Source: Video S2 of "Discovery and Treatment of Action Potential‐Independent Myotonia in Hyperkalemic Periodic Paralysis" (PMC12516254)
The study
The authors use mice carrying the M1592V mutation in the muscle sodium channel Nav1.4, a model of hyperKPP, to study involuntary muscle contraction with electrophysiology, force recording and calcium imaging.

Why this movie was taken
It follows baseline calcium in whole EDL muscles ex vivo. A wild-type muscle (top, labelled) and a hyperKPP muscle (bottom, labelled) lie side by side and are imaged together. Both express the calcium indicator GCaMP6f (greyscale, brighter when calcium rises). Contraction is blocked with BTS. Imaging at 35°C, with a 5x objective, covers periods before, during and after perfusion with 7 mM K+ (normal is 3.5 mM). For baseline imaging one picture was taken every minute; the matching figure covers about 80 min. No clock, scale bar or mark of solution changes is visible in the two frames seen; frames are probably repeated in the file.

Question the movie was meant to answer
Does the calcium signal in wild-type and hyperKPP muscle change over the recording, and if so when, where and for how long?

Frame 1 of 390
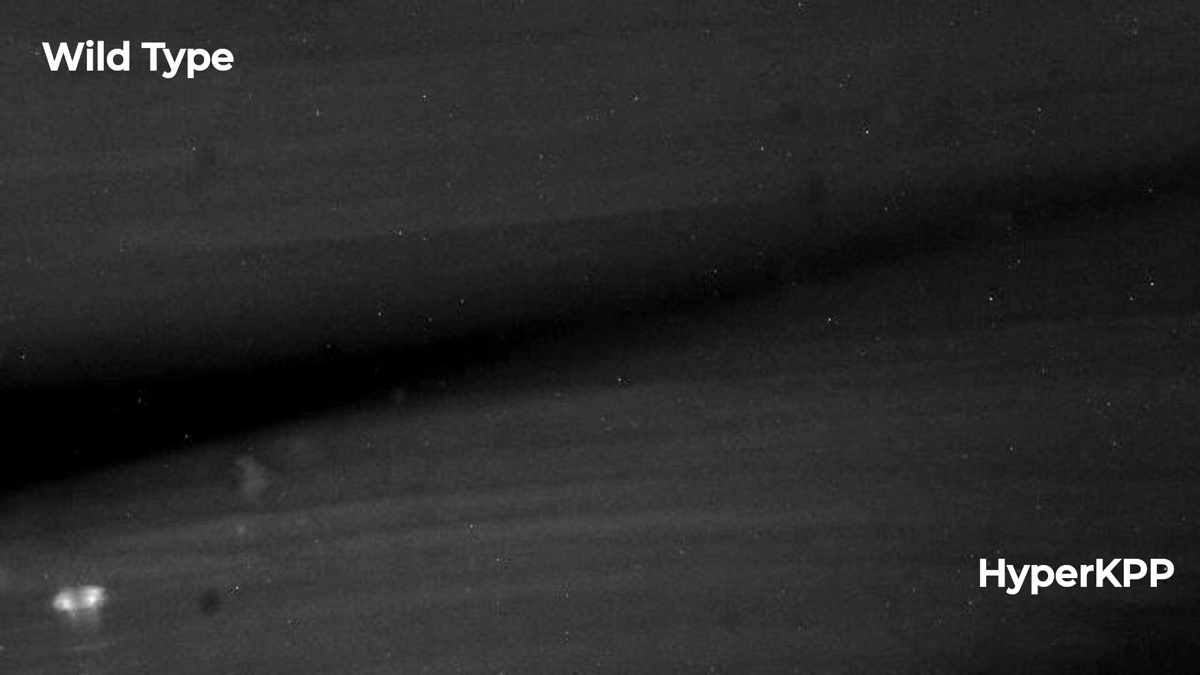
Both muscles are at rest, with calcium low in nearly all of their fibres: GCaMP6f is uniformly dim in the wild-type and the hyperKPP EDL alike, and the long parallel fibres show only as faint streaks. In a resting fibre, chloride and potassium conductances hold the membrane strongly negative, Nav1.4 stays closed, and SERCA pumps keep calcium inside the sarcoplasmic reticulum. An action potential normally opens Nav1.4 briefly; the depolarization spreads down the t-tubules, Cav1.1 triggers RyR1, and calcium escapes to the myofilaments. BTS blocks myosin here, so calcium can rise without the muscle moving.

The M1592V channel inactivates incompletely, so it can leak sodium and depolarize the fibre. Raising K+ to 7 mM depolarizes fibres of both genotypes, but in the mutant it should also recruit that leak, causing either spontaneous firing or, with further depolarization, inexcitability. The experiment asks whether calcium then rises, and in which fibres.

The mutant shows no general calcium excess yet; slightly brighter fibre bands may reflect indicator expression or focus as much as calcium. One compact bright patch in the hyperKPP muscle could be a locally injured, calcium-loaded fibre segment or adherent fluorescent tissue; a single frame cannot tell these apart. The solution at this moment is not marked, though it is presumably normal K+.

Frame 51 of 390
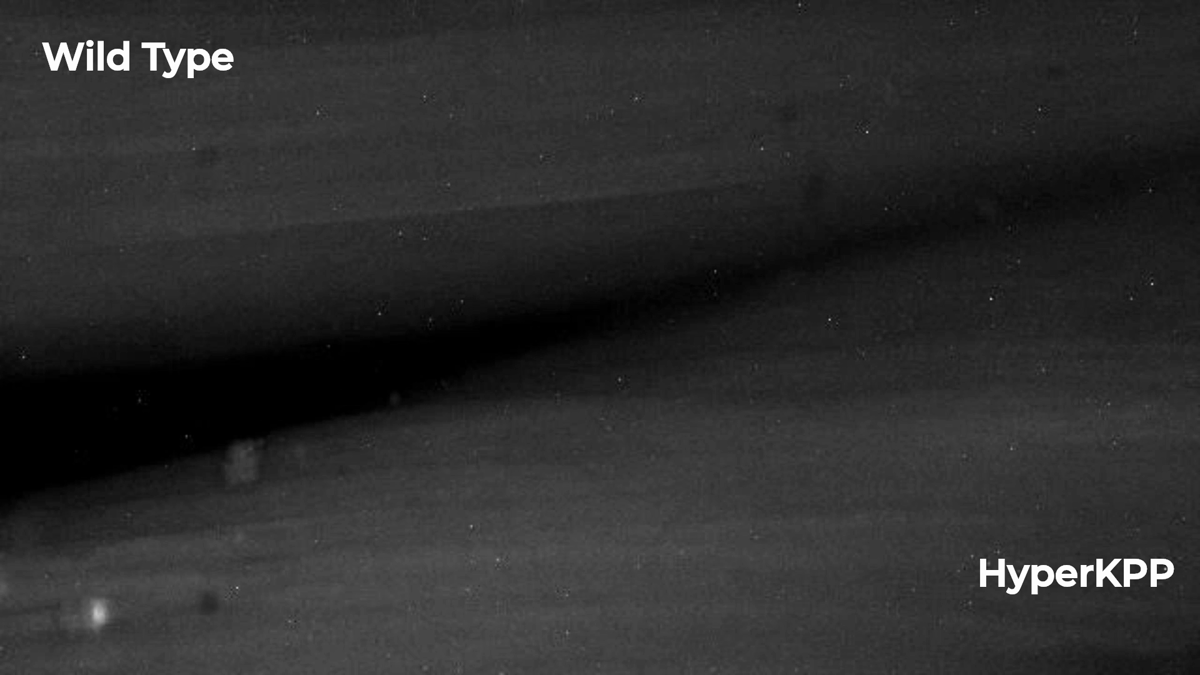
One hyperKPP fibre released calcium along its whole visible length and recovered within about a minute, while its neighbours and the wild-type muscle stayed dim. GCaMP6f lit this fibre as a continuous stripe in a single picture (frames 31 to 35), absent from the pictures before and after. Confinement to one fibre with such length-wide spread fits action potentials running along the sarcolemma and t-tubules, since adult fibres are not electrically coupled; a companion movie from this study, titled as action-potential myotonia, shows mutant fibres lighting as similar separate stripes. The mutant Nav1.4 leak probably brought this fibre to threshold, and SERCA then cleared the calcium. With about one picture a minute, a single twitch cannot be separated from a short myotonic run, and a stray motor-axon discharge is also possible.

A second, much weaker streak appears at frames 42 to 45 in mutant fibres near the wild-type muscle and only partly fades by frame 50. It could be a smaller calcium release, though a slight movement of that edge might contribute.

The far part of the hyperKPP muscle is now slightly brighter, perhaps from a small calcium rise, but both muscles jumped in position between frames 50 and 51. The compact bright patch has shrunk to a single spot, which does not settle whether it is injured fibre.

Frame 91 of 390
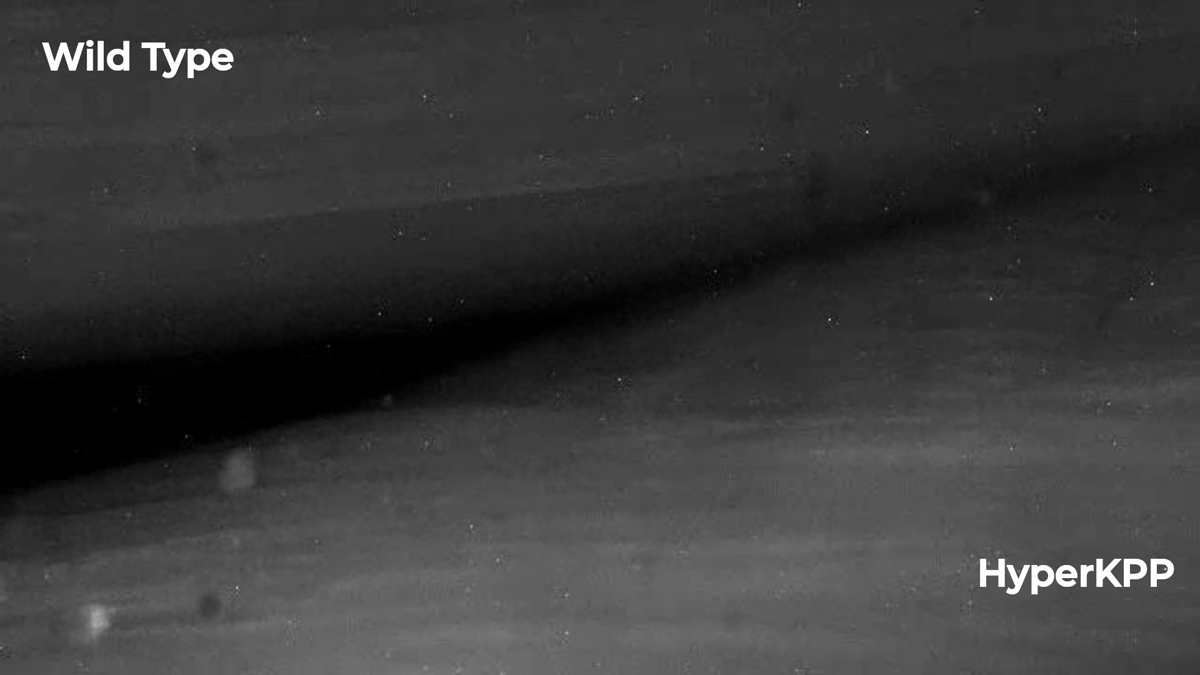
Resting calcium is now climbing across much of the hyperKPP muscle. GCaMP6f brightens step by step in broad bands of parallel fibres, by about half in the brightest, while the wild-type fibres gain less than a tenth. The wild-type muscle shares the light and the bath, so general brightening of the image cannot explain most of the difference, though a small focus shift in the mutant could add to it. This continued rise strengthens the earlier hint of a small calcium increase.

Unlike the single-fibre flash, this change is gradual, involves many fibres and does not recover. The leaky Nav1.4 probably holds these fibres partly depolarized, so that Cav1.1 lets RyR1 release calcium slightly faster than SERCA retrieves it. Frequent unsynchronized firing is less likely, because it should make different fibres stand out in successive pictures, and no new stripe appears; fast steady firing in nearly all fibres would still look smooth.

The mutant fibres also move apart sideways, widening the muscle by roughly an eighth since frame 61, which the wild-type muscle does not do. A belly that shortens at constant volume would bulge like this, and isolated M1592V muscle can develop unstimulated force (PMC4760441), but swelling or rolling of the muscle would look similar. Whether 7 mM K+ has arrived is not marked; its arrival would fit, but so would spontaneous drift of the mutant baseline.

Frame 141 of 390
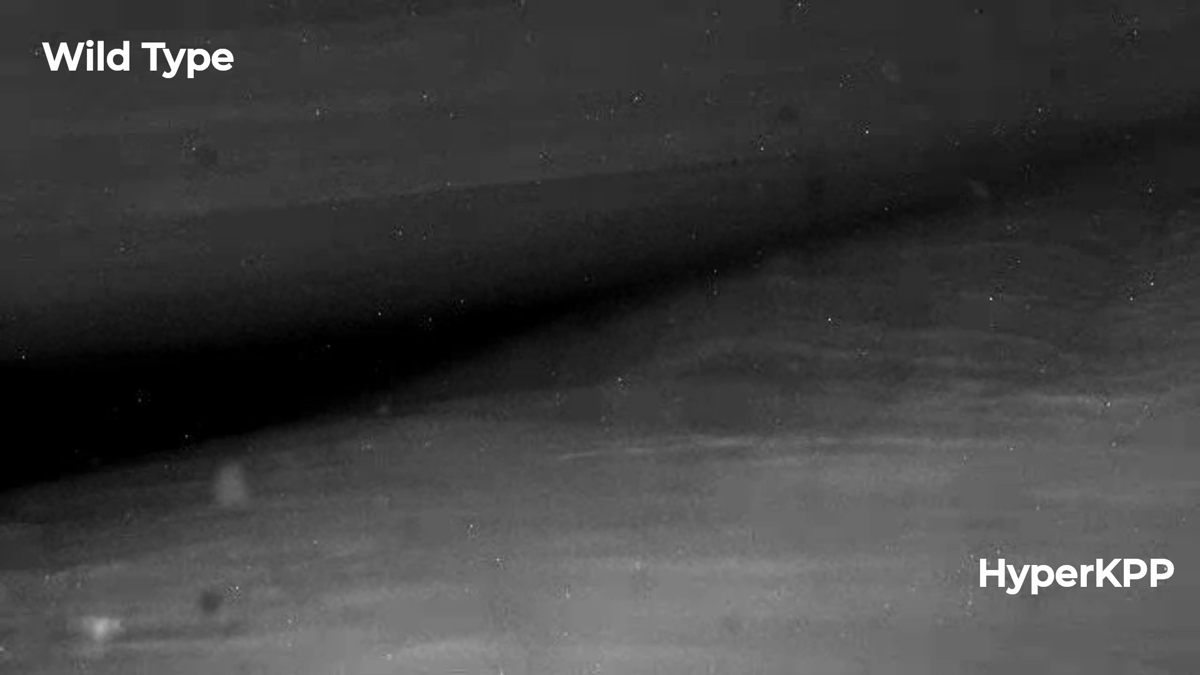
Calcium in the hyperKPP muscle keeps rising, somewhat more slowly than before and with no recovery. GCaMP6f gains about another quarter in the broad bands farthest from the wild-type muscle, while wild-type fibres remain dim and steady. Such persistence makes a brief burst of firing unlikely, and no fibre flashes on and off between pictures. It fits a lasting shift in the balance between RyR1 release and SERCA uptake, probably sustained by Nav1.4-driven depolarization.

The mutant muscle widens further as its calcium climbs, to roughly a quarter more than at frame 61, because the fibres near the wild-type muscle stay bowed outward while those on the far side move away. Narrow bright strands also emerge gradually, and the fibres nearest the wild-type muscle become curved and wavy. Bulging together with buckling fits some fibres shortening slightly despite BTS and leaving their neighbours slack; swelling or passive relaxation would look similar. The strands themselves could be fibres with higher calcium, but sharper focus as the tissue shifts would also reveal them, so they are weaker evidence for calcium than the broad, sustained brightening.

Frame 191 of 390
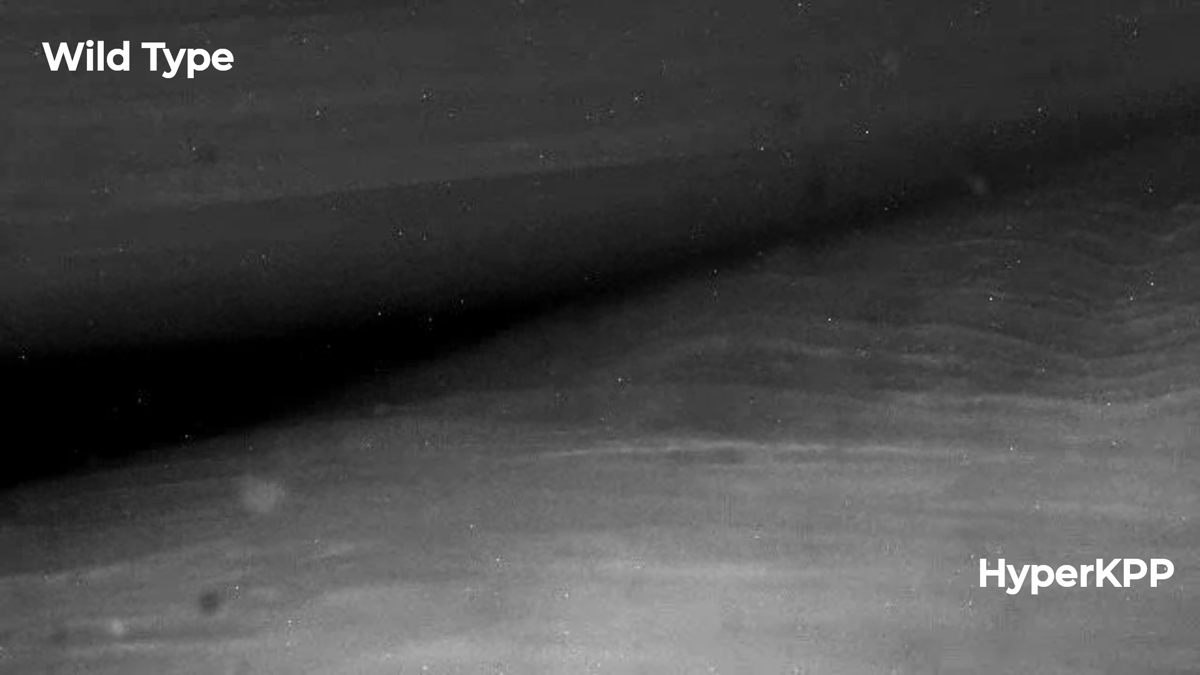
Calcium in the hyperKPP muscle is still climbing steadily, with no sign of recovery. GCaMP6f gains about another fifth in the broad bands farthest from the wild-type muscle, while the wild-type fibres stay dim. Release through RyR1 therefore probably still outpaces clearance, consistent with fibres held partly depolarized by leaky Nav1.4. The smooth, shared rise contains no new single-fibre flash, although brief firing between pictures could be missed.

The sideways widening of the mutant muscle has nearly stopped, while the fibres near the wild-type muscle become more clearly wavy at one end. If the widening came from shortening, little further shortening is taking place even though calcium still rises, perhaps because BTS limits the force; swelling that has reached its limit would fit as well.

The two compact bodies on the mutant muscle behave differently from the fibres beneath them. One breaks up and dims within two or three pictures around frames 166 to 171, leaving a small spot a little farther along the fibre axis; the other shifts slightly soon after. The surrounding fibres show no matching jump, so these bodies are not reliable markers of muscle shortening, and one or both may be loose material.

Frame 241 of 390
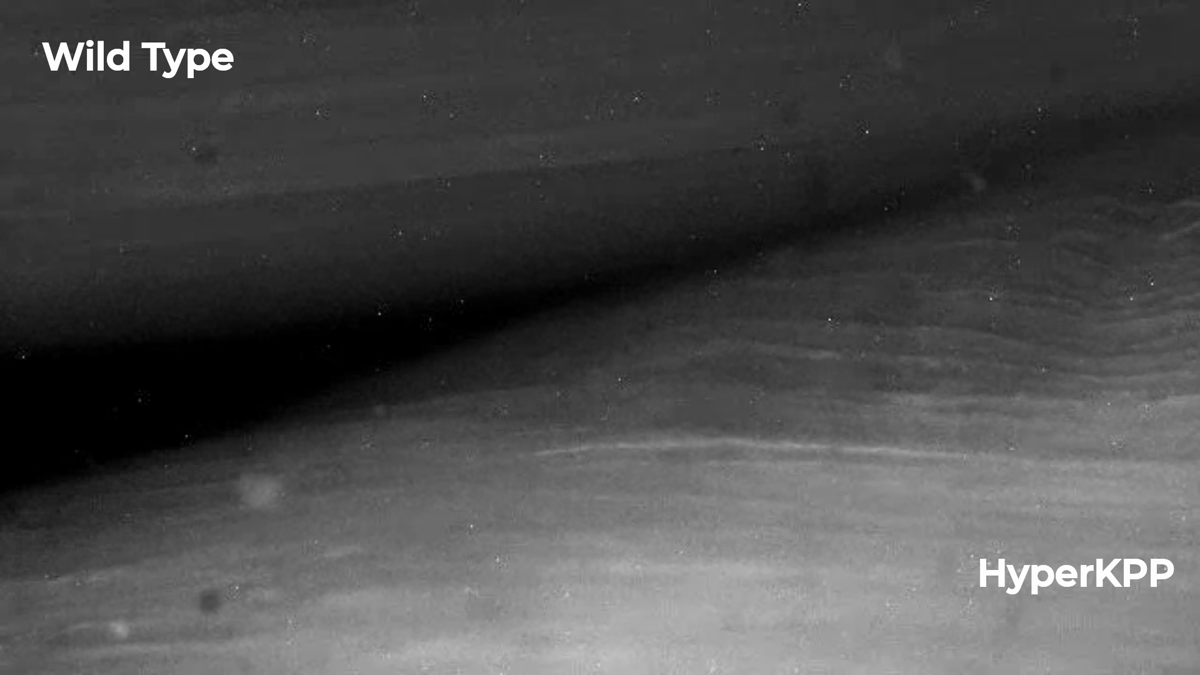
Calcium in the hyperKPP muscle is approaching a high plateau, sooner in some stretches than in others. In the middle of the broad bands farthest from the wild-type muscle, GCaMP6f gains less than a tenth, most of it early in the interval, but toward the end where the neighbouring fibres are wavy the same bands still gain nearly a fifth. The wild-type fibres stay dim and nearly steady. RyR1 release, with any calcium entry, is therefore probably coming into balance with SERCA uptake at a new, higher set point. A sustained depolarization by leaky Nav1.4 would hold fibres there; a flattening indicator response could look similar, and the uneven timing may reflect differences in depolarization, depth or focus.

One narrow strand near the middle of the mutant muscle continues to become brighter and sharper, unlike the early flash that recovered. It may be a fibre with extra calcium, but better focus would also explain it.

The mutant muscle no longer widens, and the fibres nearest the wild-type muscle bend only a little more. Whatever spread the fibres apart, shortening or swelling, has reached a limit at about the time calcium levels off.

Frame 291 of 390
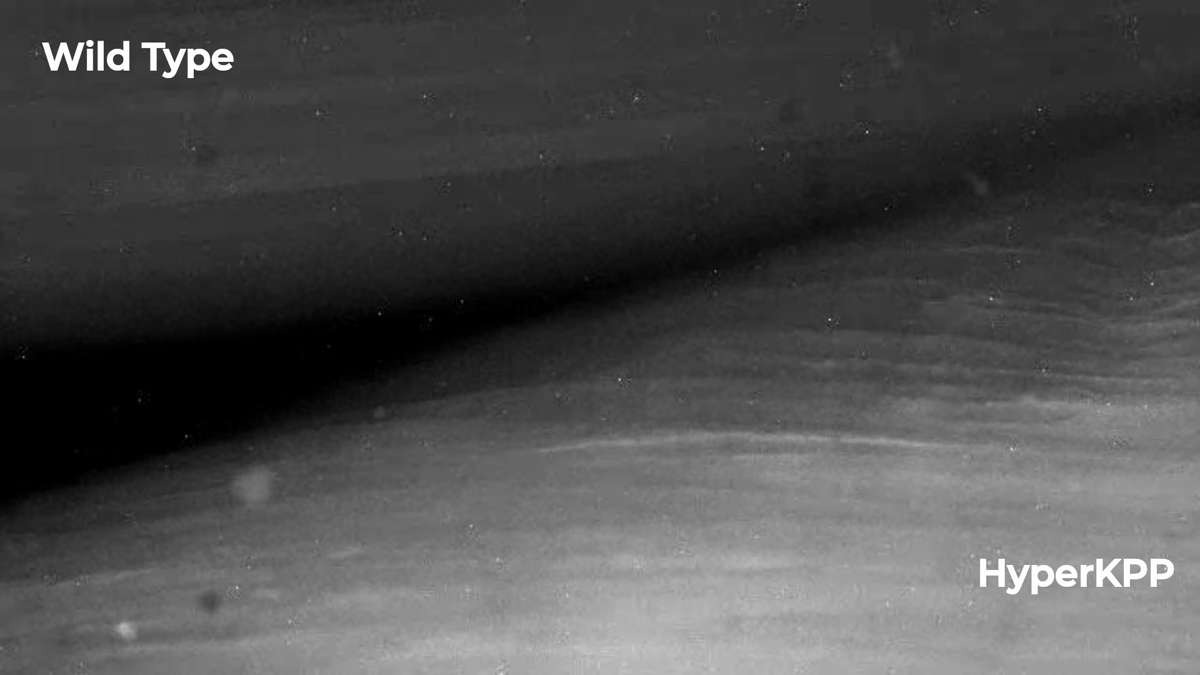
The hyperKPP muscle reaches and holds its calcium plateau: GCaMP6f stays bright in the broad bands farthest from the wild-type muscle, the last slow gain toward the wavy end stops, and the wild-type fibres remain dim. A small step up at frame 266 occurs in both muscles, so it is not a mutant calcium release. The longer this lasts, the better it fits a stable balance in which SERCA matches RyR1 release without restoring the old resting level. Leaky Nav1.4 probably sustains that release, but membrane potential is not measured. If normal K+ has already returned, the plateau has outlasted the challenge; the movie does not mark this.

The mutant muscle now begins to narrow again while its calcium stays high. Its far fibres move back toward the wild-type muscle, with a sudden shift at frame 266, and the bent fibres partly straighten while remaining sharp. This could be slack being taken up as fibres relax or slip, or swelling that recedes; if it is relaxation, shape and calcium are no longer changing together. The persistent strand and a short stretch of fibre beside it sharpen at the same shift, so tissue moving into focus explains them better than a local calcium rise. The small spot left by the compact patch begins to brighten late in the interval.

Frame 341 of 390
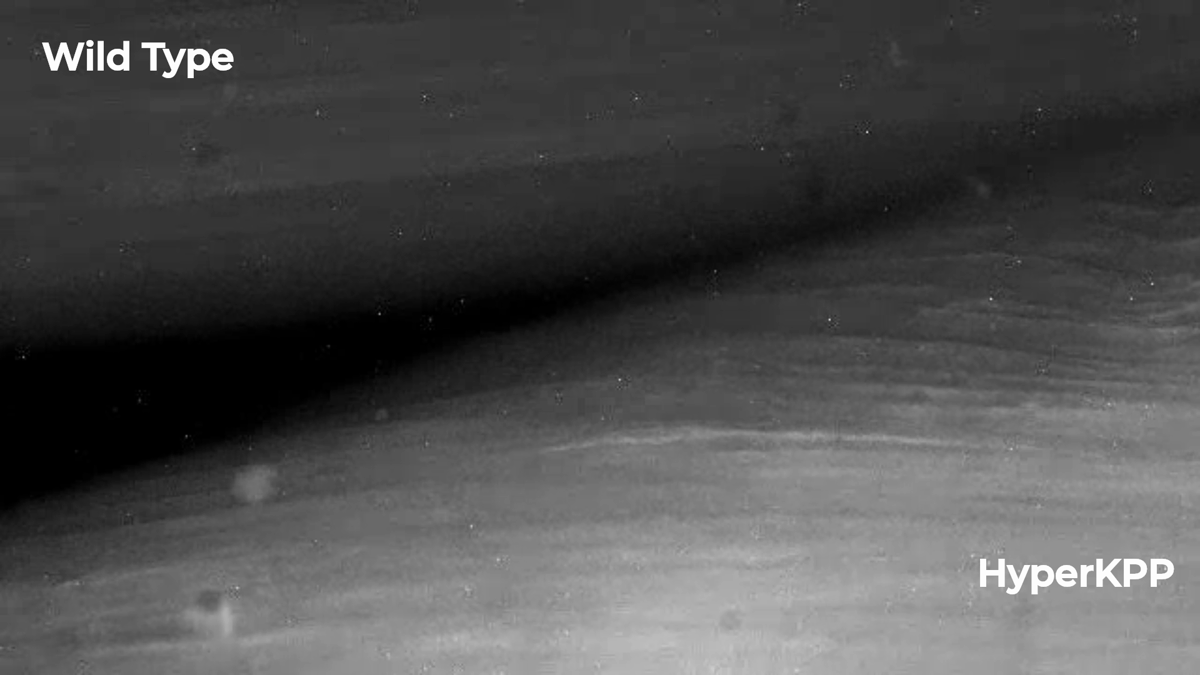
One spot in the hyperKPP muscle, far from the wavy fibres, flares and travels along the fibre axis, then disappears, while the broad calcium plateau and the dim wild-type muscle hold steady. This is the small spot left from the compact patch seen at the start. It swells and brightens sharply around frames 306 to 316, moves about four times the width of the early flashing stripe, nearly half of that within one minute, then slows and narrows into a band lying across the fibres. The band is still very bright at frame 340 and mostly gone at frame 341.

This is not an action potential, which would light the whole fibre as the early flash did. It could be a failing fibre segment: in other experiments, calcium entering through damaged membrane hypercontracts muscle fibres (PMC10499977), and here a calcium-loaded segment might retract despite BTS. A dim strip in line with the spot, where neighbouring fibres have brightened, could be a fibre that has lost its indicator, though it may also be a gap. The sudden disappearance fits indicator escaping or material detaching, and fluorescent debris carried along the surface remains an alternative. The event revives local injury as a possibility, but it does not explain the muscle-wide plateau, which still shows no recovery.

The mutant muscle also keeps narrowing slowly, without any matching loss of calcium.

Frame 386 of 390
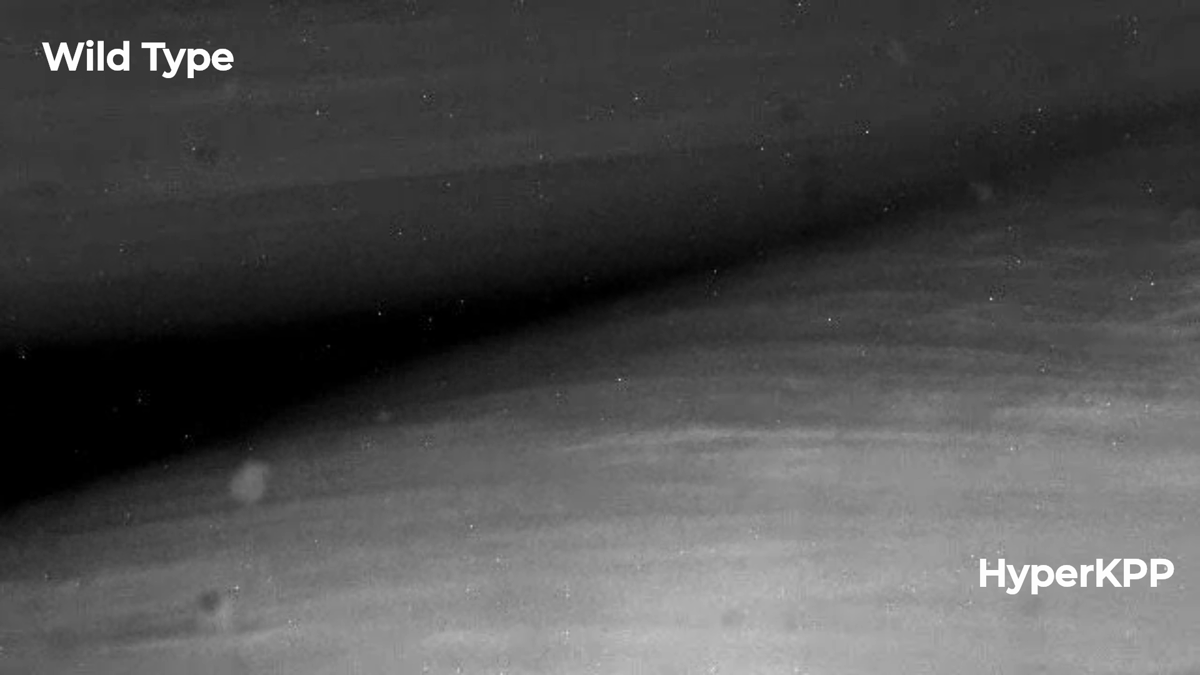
The hyperKPP muscle ends the recording with its calcium still raised: GCaMP6f stays bright in the broad bands farthest from the wild-type muscle, while the wild-type fibres remain dim. SERCA has therefore not restored the starting level, which fits persistent RyR1 release in fibres that leaky Nav1.4 probably keeps depolarized. If normal K+ has already returned, the disturbance outlasts the trigger, but neither the solution nor membrane potential can be read here.

The persistent bright strand softens gradually, then blurs markedly by frame 386, together with the wavy fibres beside it. Calcium clearance in one fibre would not blur its neighbours too, so the muscle has more likely shifted in depth, perhaps by relaxing or slipping. This weakens the earlier reading of the strand as a fibre with extra calcium. Fibres in the middle of the mutant muscle brighten slightly here, but they also pack closer together, so this need not be a further calcium rise.

The crosswise band at the local flare has faded to a faint residue by frame 346 without spreading to nearby fibres, leaving local injury or drifting debris unresolved.

